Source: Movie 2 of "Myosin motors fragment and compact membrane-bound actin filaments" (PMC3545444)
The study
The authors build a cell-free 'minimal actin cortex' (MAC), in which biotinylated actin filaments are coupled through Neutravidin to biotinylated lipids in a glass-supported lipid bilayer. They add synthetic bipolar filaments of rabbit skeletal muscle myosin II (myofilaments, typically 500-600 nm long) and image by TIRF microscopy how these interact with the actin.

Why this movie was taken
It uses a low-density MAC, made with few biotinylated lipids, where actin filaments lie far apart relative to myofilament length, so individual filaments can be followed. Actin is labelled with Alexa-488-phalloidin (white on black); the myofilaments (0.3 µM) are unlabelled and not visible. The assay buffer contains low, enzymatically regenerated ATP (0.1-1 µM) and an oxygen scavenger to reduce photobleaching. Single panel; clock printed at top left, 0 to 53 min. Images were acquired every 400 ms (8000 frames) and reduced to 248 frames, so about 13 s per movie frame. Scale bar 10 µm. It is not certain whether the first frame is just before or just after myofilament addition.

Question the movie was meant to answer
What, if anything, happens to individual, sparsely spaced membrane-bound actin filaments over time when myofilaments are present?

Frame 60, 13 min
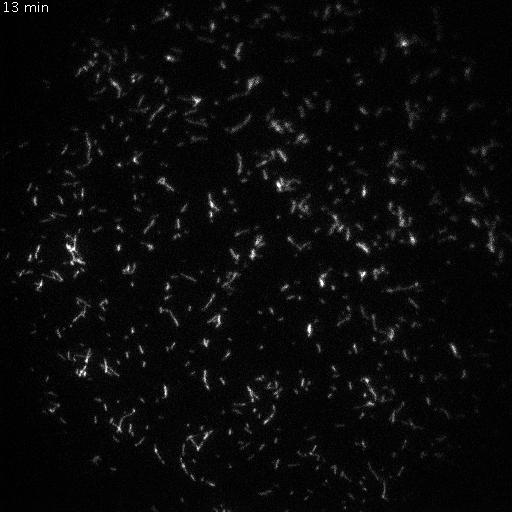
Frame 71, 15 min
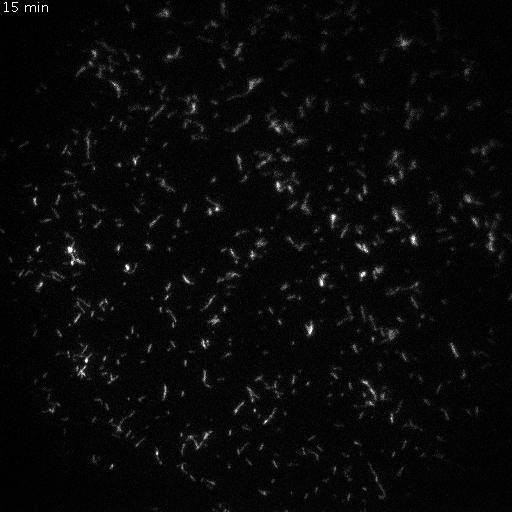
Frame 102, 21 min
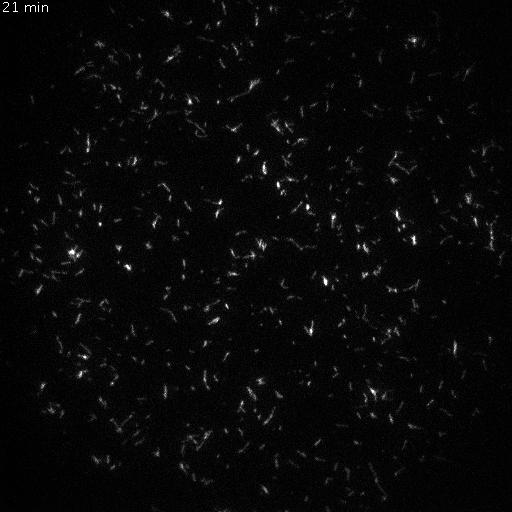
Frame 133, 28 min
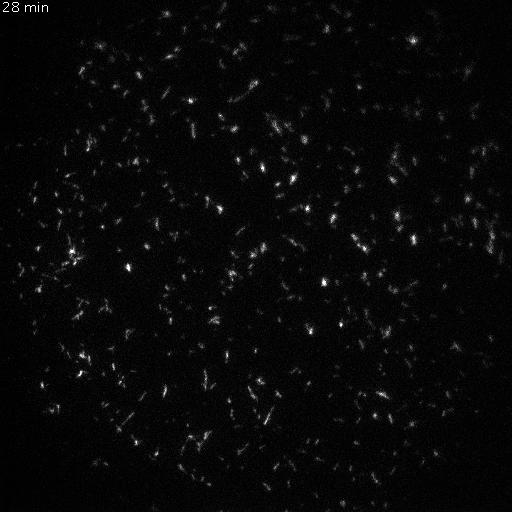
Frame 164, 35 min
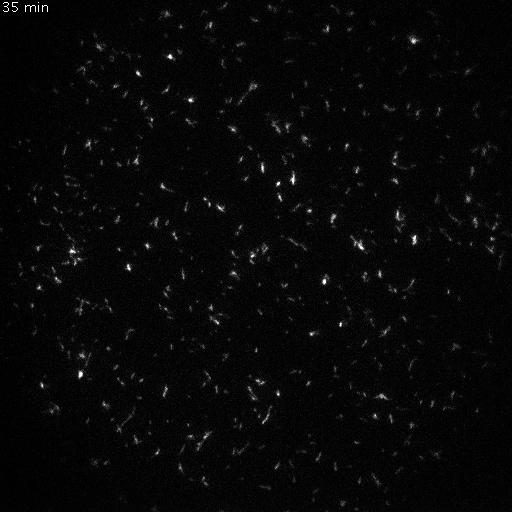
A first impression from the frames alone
A compact body opens, lies nearly straight, then compacts again. Frames: the body becomes a wide V at 24 min, is extended at 25-26 min, and is a short bright body again by 27 min. Inference: this compaction was elastic folding held by motors rather than destruction, so the actin survived intact and a motor probably released and regripped it. Fragmentation and compaction would then be separable outcomes. How often compaction reverses, and whether reversal stops as bodies age, is not explained by the background.

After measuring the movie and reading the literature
Actin V opens, but refolding falls at cut
One V-shaped actin body (one of one followed) really does swing open and nearly straighten, but one arm is probably a neighbouring filament that joined earlier, and its apparent re-compaction falls exactly on a mid-movie break in the record, so elastic refolding of a single filament was not seen.

Two tests the refolding claim needs could not be run: motors are unlabelled, and no frames exist inside the break where the body re-compacts. A third, constant signal, came out against it.

In this assay, skeletal myosin filaments turn sparse membrane-bound actin into short bright bodies. The first reader saw one body open, straighten and compact again, and proposed elastic folding of intact actin that motors hold, release and regrip.

The opening is real in this one body. It is already a V before frame 102. Its arms close to 17-32 degrees in frames 104-109, open to about 80 degrees at 113-116 and 121, then lie almost in line in 122-123 by eye. Focus and position are steady.

The return is not observed. The body is extended in frame 123 and compact in 124, and there the whole field jumps: the lowest correlation of 247 consecutive pairs, a brightness step and a focus change, while the clock stays at 26 min. The change equals roughly 15-20 ordinary frames, and focus jumps elsewhere do not produce it. I infer two acquisitions joined with unrecorded minutes between. The arms may have slid together, been severed or been lost; the former extent never returns.

Nor is the V clearly one filament. A faint filament wanders beside the body until frame 68, is gone from its place at 69, and a side piece then appears on the body. Merged raw signal, 11547, is near the earlier sum, 10834. Several measurements pull the other way: corrected for fleet dimming the merged body is about 22% too bright; its centre is 2.3-5.6 times the arms, more than two overlapped strands predict; frames 80-82 are blurred; and the body was forked before capture. The captured-arm reading is likely, not proven. Signal falls about 60% between frames 109 and 123, possibly for optical reasons.

The simplest account is filaments overlapped at a junction and pivoting about it; a myosin bridge is assumed. The paper reports fragments dragged over a remaining filament and coalescing into foci. Movie 3, one of three others opened, shows by eye a fork that swings out and later closes; this speaks for reversible opening in general, but of one filament and unmeasured. Reopening is not discussed in the passages and figures inspected.

What survives is narrow: one body's arms pivot shut and open before the break. How common this is was not counted. Practical caution: motion or lifetime measured across frames 123-124 of this movie is unreliable.

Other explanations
(1) One intact filament unfolding elastically and refolded by motors. For: fairly constant contour, forks before capture, Movie 3 fork opening and closing. Against: neighbour capture, non-constant signal, return step on a whole-field break. 15%.
(2) Arms severed or lost in the gap. For: extent never regained; two faint spots flank the body in frame 124. Against: event unseen, spots may be unrelated. Concerns only the second half: about 45%, against about 40% for arms sliding into overlap.
(3) Focus or display artefact as the cause of the opening. Against: sharpness 0.0357-0.0363 in 101-123 and arms resolved in most successive frames. Under 3%.
(4) Dimming in 113-123 as real actin loss. Signal partly returns by 125 together with a field-wide rise, so an optical cause is favoured but neither is shown.

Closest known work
PMC3545444, the only paper opened: same experiment; coalescence and compaction by overlap account for a bright centre with arms. Left as new: only that one such body's arms narrow and reopen before the cut. Not opened, search openings only: PMC7175421 (myosin II filaments and membrane-attached actin by interferometric scattering), PMC4995457 (actin breakage against myosin density and ATP), PMC5007339 (network contractility).

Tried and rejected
First crop was on the wrong object, corrected from the overview. A population script returned nothing and was rerun: 128 isolated bodies in frames 83-123 give a median extent ratio (95th/5th percentile) of 1.59 and median signal CV of 0.156; the V body's own extent varies little by this measure, so it is not an outlier, and the threshold merges neighbours, so no reopening rate is claimed. Total/fleet is unstable late because the integer median background flips. Angle fit fails on 122-123. Searches returned no title or opening on reopening; limited search.

